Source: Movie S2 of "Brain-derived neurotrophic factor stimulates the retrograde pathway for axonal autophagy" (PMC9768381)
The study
The authors use live imaging of cultured mouse neurons to ask how the neurotrophin BDNF affects autophagy in axons, and whether autophagosomes carry BDNF. To follow BDNF they attach it to fluorescent quantum dots (Qdots, 605 nm) through a biotin-streptavidin link.

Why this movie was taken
It is a control for the Qdot labelling method. A wild-type primary mouse cortical neuron (8-9 days in culture) expresses TrkB-GFP, the GFP-tagged BDNF receptor. It was incubated for a short term (3-7 h) with Qdots that had been mixed with water instead of BDNF, then washed and imaged by spinning disk confocal. Top panel: TrkB-GFP. Bottom panel: Qdots in the same axon, with the axon outline drawn in white. A yellow line separates the panels. Both are shown in greyscale. Retrograde (towards the soma) is to the right. One frame every 2 s for 5 min, played 30x real time. Scale bar 3 µm.

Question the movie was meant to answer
Without BDNF attached, what Qdot signal is there in the axon, does it move, and how does it relate to TrkB-GFP?

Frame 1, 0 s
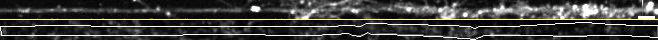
This cortical axon carries TrkB, the BDNF receptor, in its plasma membrane and in organelles that move along its microtubules. From other work, BDNF binding activates surface TrkB and drives its endocytosis. Some of the receptor and ligand then travel together in signalling endosomes, which dynein hauls toward the soma, while kinesins carry newly made receptor outward. A Qdot bound to BDNF should share that route. Here the Qdots carry no BDNF, so they have no ligand with which to engage TrkB. They could enter only by sticking nonspecifically to the membrane or by being swallowed with bulk fluid, and the control tests how much of that occurs.

At the start the axon is well stocked with receptor. TrkB-GFP forms a dim continuous line, probably surface receptor plus unresolved small carriers, studded with puncta that are probably endosomes or transport vesicles. These are sparse distally and crowded in the somaward half, where the axon may be thicker or other TrkB-GFP-positive processes may overlap it. In the close-up, one bright punctum lies on an oblique TrkB-GFP line, probably such a process crossing the axon. Within the outlined axon, the Qdot channel shows only faint mottling near background and no distinct punctum matching the TrkB-GFP compartments. One frame cannot show which organelles are moving.

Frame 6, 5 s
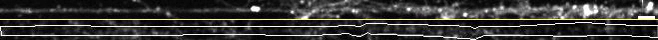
The axon is already sorting its TrkB into two behaviours. Most of the larger TrkB-GFP compartments hold their place, including the brightest one in the sparse distal stretch, so they are probably tethered, paused or too bulky to move readily. Between them, in the crowded somaward half, smaller TrkB-GFP structures rearrange within seconds. Beside a stationary punctum, an elongated one changes shape and then appears about half a micrometre closer to the soma. That would fit a tubular carrier pulled by dynein along a microtubule, but at this spacing different vesicles swapping places could look the same, so net retrograde transport is not yet shown.

The Qdot channel does not follow this traffic. Within the axon outline it remains faint mottling, and one weak patch near the shifting TrkB-GFP flickers but stays put. That patch could be background or a Qdot stuck nonspecifically. So far, no distinct Qdot cargo travels with the receptor.

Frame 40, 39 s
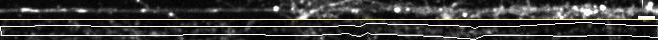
The axon is now clearly hauling TrkB toward the soma, which corrects the earlier reading of the brightest distal compartment as tethered: it was two large TrkB-GFP organelles side by side, and both move. One leaves by 10 s and enters the crowded stretch at about 0.8 µm/s. It pauses there for some 6 s from 28 s, then runs on faster, at about 1.6 µm/s, covering roughly 24 µm in all. Such speeds and pauses fit dynein-driven endosomes on microtubules. Its partner lingers until about 22 s, advances some 5-6 µm, then slips back nearly 2 µm by 39 s, probably because kinesin is bound to the same organelle. Smaller bright TrkB-GFP carriers also appear in the distal axon from 20 s and move somaward at about 2 µm/s.

The Qdot channel shows no matching cargo. A weak patch near the pair's starting point stays behind after both organelles leave, favouring background or a stuck Qdot. Active receptor transport without Qdot signal means the missing Qdot cargo cannot be blamed on stalled traffic.

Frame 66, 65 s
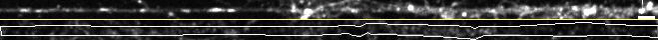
The axon keeps drawing TrkB toward the soma, mostly as runs broken by long pauses. The lagging large organelle recovers from its backward slip and creeps about 5-6 µm into the start of the crowded stretch, pausing around 52-56 s. The likely leader advances about 2 µm, slips slightly, then stays nearly in place. A small TrkB-GFP compartment that it had drawn level with apparently separates from it at 52-56 s and settles about 2 µm further out, which would suit a cargo pulled by kinesin. Near the somaward end, another large TrkB-GFP organelle sits until about 56 s, then runs at roughly 1 µm/s, so a stationary compartment can be paused rather than permanently anchored. Changing motor engagement or crowding could explain these stops.

In the distal axon, smaller carriers, some elongated, arrive in succession and shift mainly somaward, at perhaps 1-2 µm/s. They are too alike to track individually with certainty, so some reversals are possible.

No Qdot punctum accompanies any of them. The mottling flickers without consistent movement, so even this busier receptor traffic shows no detectable Qdot cargo without BDNF.

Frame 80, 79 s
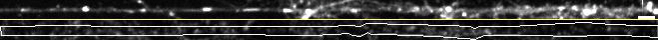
The axon now delivers a fresh large TrkB-GFP organelle from further out, showing that retrograde supply continues. It enters at the distal end by 70 s and covers about 14 µm by 79 s, averaging roughly 1.5 µm/s with uneven steps but no visible reversal. That persistence suits a dynein-driven endosome, although TrkB-GFP alone cannot distinguish a signalling endosome from a later endosomal or autophagic compartment.

The likely leader of the earlier pair restarts, advances about 7 µm at a slower pace and stalls again by 77 s. Its lagging partner stays parked at the entrance to the crowded stretch, as smaller carriers approach at up to about 1.5 µm/s. Some of those carriers look elongated, through tubular shape, closely spaced vesicles or motion during exposure. Different motor engagement or local obstacles probably explain the contrast.

The Qdot channel shows no punctum following the new organelle or the smaller carriers, so this wave of receptor transport also carries no detectable Qdots.

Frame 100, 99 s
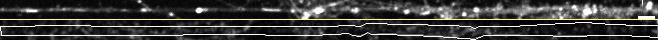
The axon keeps its TrkB moving somaward, and its crowded stretch slows that traffic without closing it off. The large organelle from further out runs about 20 µm in 18 s, peaking near 1.8 µm/s, then almost stops by 99 s. This suits dynein hauling interrupted by a pause.

Nearer the soma, a large organelle, probably the stalled leader, restarts after 86 s. It advances about 3 µm and lingers beside a small stationary TrkB-GFP compartment until 96 s, then moves on about 1.5 µm alone. The two probably sit on separate tracks or in adjacent processes; brief tethering is possible, but proximity alone does not show contact.

The parked partner itself gains nearly 2 µm between 84 and 98 s as elongated carriers run up against it, so it is slow rather than fixed. One elongated carrier emerges ahead of it at 89 s and continues at roughly 1.4-1.9 µm/s. The round partner remains behind, so this is a separate cargo that passed it.

No Qdot punctum follows any of these organelles; the faint patches flicker in place.

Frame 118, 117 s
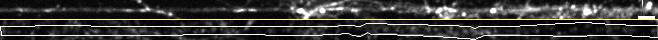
The axon restarts its large distal TrkB organelle, confirming that the halt near 99 s was a pause. The organelle holds until about 105 s beside a small TrkB-GFP compartment, edges forward by 108 s, then runs at roughly 1.5-2 µm/s to the entrance of the crowded stretch, about 18 µm in all. Dynein re-engaging, or a local obstacle clearing, would explain this stop and start.

An elongated carrier runs the other way from 98 to 106 s, about 10 µm outward at 1.3 µm/s, which would fit kinesin-driven transport. Around 108-112 s it probably turns back about 4 µm and halts, as if its motors had switched. The large organelle then passes it. The probable leader waits until about 108 s, then advances some 3 µm in short steps. The parked partner only jitters by about 1 µm.

One Qdot patch brightens above the mottling at 106-110 s, not far behind the probable leader. It shifts less than 1 µm outward while the leader leaves somaward, then is gone. It could be a Qdot or noise, but it is not cargo shared with any moving TrkB organelle.

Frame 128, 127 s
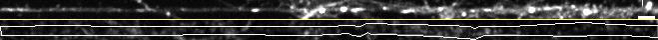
The axon now pulls several TrkB organelles through the crowded stretch at different speeds, with fast carriers slipping past slow ones. The probable leader makes its steadiest recent advance, about 7 µm somaward at roughly 0.5-1 µm/s. A smaller TrkB-GFP carrier appears to catch it at about 2 µm/s, overlap it near 125 s and emerge ahead. Separate microtubules, or adjacent processes, would allow such overtaking.

At the entrance, the large distal organelle converges on the parked partner by 122 s. One large compartment then leaves about 4 µm ahead, slips back roughly 1 µm and partly recovers, while another stays at the parking site. The simplest reading is passage past a still-parked partner, but their overlap permits exchange of identities. The backward slip could reflect opposing kinesin or brief dynein detachment. A smaller carrier probably overtakes here too.

No Qdot punctum follows these organelles; faint patches still only flicker.

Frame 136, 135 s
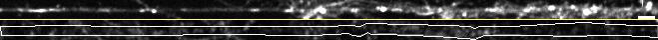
The axon resumes hauling the large TrkB organelle that had pulled clear of the parked partner. It waits until 128 s, runs at roughly 1.5 µm/s, then slows after 131 s, gaining about 7 µm somaward in all. Its earlier backward slip was therefore temporary. The compartment at the parking site does not move, so an obstacle blocking the whole axon is unlikely; its own motors or tethering probably hold it. A small TrkB-GFP compartment meanwhile creeps the other way, about 2.5 µm outward since 122 s, and the large organelle passes it near 134 s. Cargoes travelling in opposite directions can therefore pass within this stretch.

The probable leader barely moves until about 134 s, then jumps nearly 3 µm. Between these two, an elongated TrkB-GFP carrier becomes wavy as it shifts somaward, suggesting a flexible tubule under uneven motor pull, although adjacent vesicles could mimic this. Another bright carrier enters distally by 131 s and covers about 7 µm in 4 s.

One small punctum moves about 2.5 µm outward, but along a thin crossing process whose polarity is unknown, so it is not evidence of anterograde transport in this axon.

No Qdot punctum accompanies any of these carriers.

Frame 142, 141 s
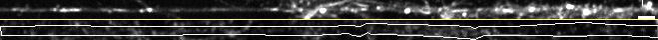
The axon sends a fresh group of elongated TrkB carriers somaward. After 137 s, two move through the distal axon at roughly 1.6-2 µm/s, keeping almost the same spacing, as expected if dynein drives both along unobstructed microtubules. Each spans about 3-4 µm, but motion during exposure could account for much of that length, so they need not be tubules. The bright punctum ahead of them is the one that came in along the crossing process; it is still creeping outward by about 1 µm where that process meets the axon, so it may not belong to this axon.

The large distal organelle gains about 4 µm in two short runs separated by a stop at 137-139 s, while the partner stays parked. Near the soma, the probable leader continues another 2.5-3 µm and halts just short of the bright stationary cluster. The bright compartment now about 3.5 µm behind its 135 s position is most likely a carrier that had been following it and stops there, so the leader need not have slipped back.

No Qdot punctum travels with the new carriers; the faint mottling shows no directed movement.

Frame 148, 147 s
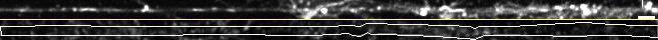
The axon keeps its large distal TrkB organelle creeping somaward, about 3 µm in 6 s, while shifting from one side of the axon to the other. By 145 s an elongated carrier, moving at roughly 1.4 µm/s, draws up against it, and their signals then overlap. The sideways shift could mean that the organelle changes microtubules or steers around other cargo. Contact or fusion cannot be inferred from overlap. The parked partner still only jitters, while nearer the soma the probable leader steps about 2 µm into the bright cluster by 147 s.

In the distal axon, the rear of the two long carriers runs about 3 µm by 143 s, then stops. It stays nearly 3 µm long while halted, so motion during exposure cannot explain its length: it is a tubule or a closely packed row of vesicles. The other carrier probably reaches the bright punctum at the crossing, where their signals merge. That punctum drifts out of the axon's line along the crossing process, so the overlap need not be a meeting of two cargoes on one track. Further along, a smaller carrier moves somaward at about 1-2 µm/s.

No Qdot punctum follows the creeping organelle or the halted carrier, which would be easy to match if it carried Qdots bright enough to detect.

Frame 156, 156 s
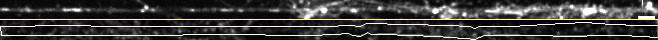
The axon now passes a bright, elongated TrkB carrier somaward through the crowded stretch while its neighbours stay put. The carrier lies ahead of the large distal organelle by 151 s and covers about 6-7 µm by 155 s at up to roughly 2 µm/s, passing a small stationary TrkB-GFP punctum, as expected of dynein cargo. By 156 s its signal spans about 6 µm as two elongated pieces, one still in place and one ahead. Either a tubule has been stretched or divided, or two carriers were travelling together. Its origin in the earlier overlap is unclear. The large organelle gains about 2 µm but stalls after 151 s, so the same stretch still permits fast movement past a slow cargo.

In the distal axon, the halted long carrier holds until 152 s. By 156 s the bright signal lies about 2 µm further out, suggesting a brief reversal, although an arriving carrier could mimic it. Smaller puncta ahead continue somaward at about 1-1.5 µm/s.

No Qdot punctum follows the fast carrier; nearby patches merely fade and reappear in place.

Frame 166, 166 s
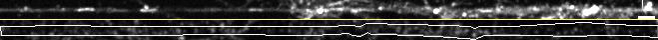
The axon pulls the front piece of the long TrkB carrier out of the crowded stretch past cargoes that do not move. The front piece runs about 4 µm in 2 s after 156 s, then advances roughly 6 µm more before merging with a bright stationary TrkB-GFP cluster nearer the soma. The rear piece stays behind as a 2-3 µm elongated compartment until about 162 s; an elongated carrier then appears ahead of it at 164 s and has moved on by 166 s, probably the same piece following. This suggests a shared microtubule route driven by dynein. The large distal organelle and parked partner stay in place, the latter jittering outward by about 0.6 µm, while a smaller carrier probably passes it at about 2 µm/s.

In the distal axon, the long halted carrier returns about 2.5 µm somaward by 158 s, then stops again, still about 3 µm long, so its outward shift was probably temporary.

One faint Qdot patch lies about 1.5 µm from a stationary TrkB-GFP punctum and stays there as both carriers pass. It could be background or a stuck Qdot, but is not travelling cargo.

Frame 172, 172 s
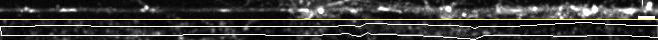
The axon now pushes one of its long TrkB carriers outward. The halted distal carrier moves about 2.5 µm away from the soma by 168 s, at roughly 1.3 µm/s, then settles after a further 0.5 µm. It keeps its roughly 3 µm length, and its bright beads travel together, as expected of a beaded tubule or linked vesicles. This second outward shift supports the brief reversal seen near 156 s over an arriving carrier. Kinesin probably shares this cargo with dynein, so the two alternate with little net progress.

Other carriers keep going somaward along the same axon. One appears to cross the distal stretch at about 2 µm/s, and an elongated carrier probably moves through the crowded stretch at 1-2 µm/s, past a stationary punctum. The large distal organelle restarts, gains about 2 µm by 170 s and stops; the parked partner steps forward nearly 1 µm and returns.

No Qdot punctum follows the outward run or the somaward carriers.

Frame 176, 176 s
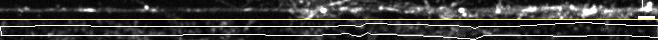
The axon switches its long distal TrkB carrier back to somaward transport. The carrier first holds and shifts outward by about 0.5 µm at 174 s, then covers roughly 4 µm toward the soma by 176 s, at about 2 µm/s. That is as fast as carriers that never stopped, so its earlier outward runs and halts did not mean it had lost working dynein; the balance between dynein and kinesin probably tips from moment to moment. It stays elongated as it moves, though motion during exposure may contribute.

In the crowded stretch, the large distal organelle restarts and advances about 2.2 µm, at roughly 0.6 µm/s, until it lies beside a small stationary TrkB-GFP punctum. The parked partner edges forward only about 0.5 µm, while an elongated carrier beside it overlaps it at 174 s and probably passes. Near the soma, another elongated carrier appears to run outward, about 3.5 µm since 172 s, so outward movement is not limited to the distal carrier.

No Qdot punctum makes the distal carrier's 4 µm jump; nearby faint patches show no matching shift, as expected of background or stuck Qdots.

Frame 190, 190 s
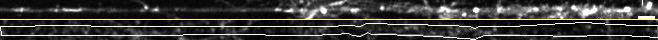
The axon keeps shuttling its long distal TrkB carrier without net delivery. The carrier turns back and runs about 4 µm outward by 181 s, mostly at 1.5 µm/s or so. It recovers about 3 µm somaward between 183 and 185 s, then moves outward again by more than 2 µm, ending nearly 3 µm further out than at 176 s. Repeated reversals at similar speeds suggest that kinesin and dynein both remain on this cargo and alternate, rather than a track blocked in one direction.

Elsewhere dynein-type transport still wins. The large distal organelle waits beside the small stationary punctum until 183 s, pulls away about 2.5 µm by 188 s and stops, showing that the two were not firmly joined. Nearer the soma, the outward-running carrier slows and halts at the somaward edge of the stationary cluster by 181 s. After 184 s a bright compartment leaves that same spot somaward and covers about 4.5 µm, slowing at the end. It may be the same cargo reversing, or one released from the cluster. The parked partner stays put while small carriers probably approach it.

No Qdot punctum repeats the distal carrier's back-and-forth path or follows either somaward run.

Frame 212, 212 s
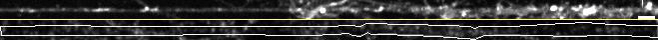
The axon gives its large distal TrkB organelle its best run since it stalled in the crowded stretch, about 14 µm somaward. It creeps at roughly 0.5 µm/s, accelerates to about 1.5 µm/s by 205 s, then halts almost at once. Near 197 s it overlaps a stationary TrkB-GFP compartment and leaves it behind, so meeting another cargo need not stop it. Increasing dynein engagement or a clearer track could explain the acceleration. An elongated carrier appears briefly behind it at 201 s.

The long distal carrier gains about 5 µm somaward in all, with further back-and-forth on the way: by 198 s it drops back 2-3 µm and by 200 s it has recovered, and a smaller setback follows near 206 s. Its shuttling therefore does allow some net progress. The parked partner stays put. Nearest the soma, a bright compartment probably continues to the edge of the field.

The brightest Qdot patch near the large organelle, at the axon's border, has flickered at that spot since the start. It brightens at 194-196 s as the organelle goes by, stays there as the organelle moves over 6 µm away, and fades after about 205 s. It is background or a stuck Qdot, not co-transported cargo.

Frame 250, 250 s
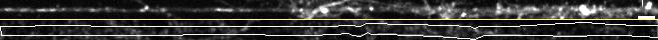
The axon sends its long distal TrkB carrier on its longest runs yet, in both directions. The carrier first slips about 3.5 µm outward by 218 s. An equally long carrier then runs about 27 µm somaward by 232 s, at roughly 2 µm/s, passing the bright punctum on the crossing process at 222-225 s. It turns at once and runs about 15 µm back outward by 242 s, at 1.5-2 µm/s, then turns again near that crossing and regains about 13 µm by 250 s. Successive frames show one such elongated carrier between these turns, so a single cargo using kinesin and dynein alternately is the simplest reading, although signals overlap at the crossing. Its shuttling disabled neither motor.

The large distal organelle stays put until 218 s, then runs about 4 µm and joins the bright cluster by 225 s, which then changes shape; fusion cannot be inferred. The small compartment in the crowded stretch resumes its outward creep, about 2 µm by 237 s, then holds, while the parked partner only jitters.

No Qdot punctum follows these movements; the mottling only flickers, even where the long carrier departed.

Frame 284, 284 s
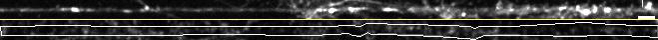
The axon completes the delivery run begun by its long TrkB carrier and at last shifts the parked partner. The carrier covers about 9 µm somaward by 256 s, at roughly 1.6 µm/s, then slows and reaches the partner by 261 s, still about 3 µm long. There the signals merge, so its later course is uncertain. By 273 s an elongated bright compartment lies beyond the partner, and by 284 s another is 6-7 µm further somaward. The partner itself gains just over 1 µm after 267 s and keeps it, probably because its motors engaged or a tether gave way. The small compartment ahead creeps another 2.5 µm outward.

Distal supply continues: one carrier appears to run about 17 µm at 2 µm/s from 268 s, while another nearly pauses until 278 s, then covers 9 µm in 6 s.

Near the soma, a small TrkB-GFP compartment moves about 6 µm outward, reaching the bright cluster by 275 s. A brighter compartment then separates from that edge and heads back toward the soma by 284 s. It may be the same cargo turning, or one released from the cluster.

No Qdot punctum follows these movements, so Qdots without BDNF still show no detectable co-transport with TrkB.

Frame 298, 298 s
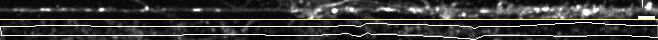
The axon ends the movie still delivering TrkB toward the soma. A small distal carrier probably runs the whole sparse stretch to the edge of the crowded one, about 30 µm at roughly 2 µm/s, slowing briefly near 289 and 293 s. A brighter carrier behind it slows at about the same time, then goes by the bright punctum at the crossing. That punctum lies on the crossing process, so it need not share a track with the carrier. New carriers follow.

In the crowded stretch, an elongated compartment beyond the parked partner travels about 17 µm at 1.2 µm/s. Two behind it give way by 293 s to one large compartment, which then barely moves; overlap or reversal explains this as well as fusion. The parked partner shifts only about 0.5 µm. The bright compartment that left the somaward cluster probably leaves the field.

No Qdot punctum accompanies any of these. Throughout, active TrkB transport in both directions carried no detectable Qdots without BDNF, arguing against substantial nonspecific entry into these carriers here, though dim or rare uptake could be missed.

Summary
The axon carries TrkB, BDNF's receptor, in mobile organelles. In other work, dynein hauls TrkB endosomes toward the soma and kinesins carry TrkB outward; a BDNF-bearing Qdot should join the endosomes, but these Qdots lack the ligand.

TrkB-GFP traffic was mainly retrograde throughout, often at 1-2 µm/s with pauses, close to the 1.5 µm/s reported for active phases of BDNF-Qdots in sensory axons [PMC9008462]. By 39 s one large organelle had run about 24 µm somaward. Another entered by 70 s, then alternated runs with halts (99-105 s), slowed in the crowded stretch after about 122 s, and advanced about 14 µm between 190 and 212 s. Some cargo went outward. One carrier ran about 10 µm outward at 98-106 s, and a small compartment crept about 7 µm outward between 56 and 272 s. A long distal carrier halted at 143 s, reversed repeatedly from about 156 s, then ran about 27 µm somaward by 232 s, 15 µm back by 242 s, and somaward again. One organelle, parked after about 56 s, gained only about 5 µm by the end while others passed, so stopping was organelle-specific. Motors were not imaged; their roles are inferred from direction and speed. No Qdot punctum joined this traffic.

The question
The movie answers clearly for this axon, but only partly for the method in general. Without BDNF attached, the Qdot channel shows only faint, flickering mottling near background, at 0 s as at 298 s. The brighter patches stay in place and fade: one at the axon's border flickers from the start until about 205 s. The brightest, at 106-110 s, shifts less than 1 µm outward while the nearest moving TrkB organelle goes somaward. Averaged along the paths of two large organelles, Qdot signal is no higher than at the same places at other times. In the matching BDNF-Qdot movie of another axon, bright Qdot puncta travel with TrkB-GFP: fluctuations in the two channels correlate at about 0.65, against 0.03 here. Active TrkB transport therefore brings in no detectable bare Qdots, and the contrast supports BDNF-dependent labelling. Display scaling differs between the movies, each shows one axon, and dim or rare uptake could be missed.

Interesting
1. The long distal carrier reverses repeatedly from about 156 s at similar speeds both ways, with runs of up to 27 µm. Kinesin and dynein may share one cargo; purified opposing motors on one vesicle can produce such runs and reversals without other regulators [PMC10662051]. Confidence is high for the reversals and moderate for identity after 225 s, because signals overlap at a crossing process. Photoactivating TrkB on single carriers while perturbing each motor or its adaptors would test this.

2. The parked partner stays within a few micrometres from about 56 s while cargoes pass, with small advances at 84-98 s and after 267 s. It may be tethered, or a different compartment such as a late endosome or amphisome; TrkB amphisomes in hippocampal axons stop at boutons [PMC6884526]. Confidence is high for parking and low for cause. Rab7, LC3 and LAMP1 co-imaging, plus actin or microtubule disruption, could distinguish these.

3. Some carriers remain about 3 µm long when halted (147 s), so motion during exposure cannot explain their length. They may be beaded tubules or linked vesicles. Confidence is high for length and low for structure. Super-resolution or correlative electron microscopy would resolve this.

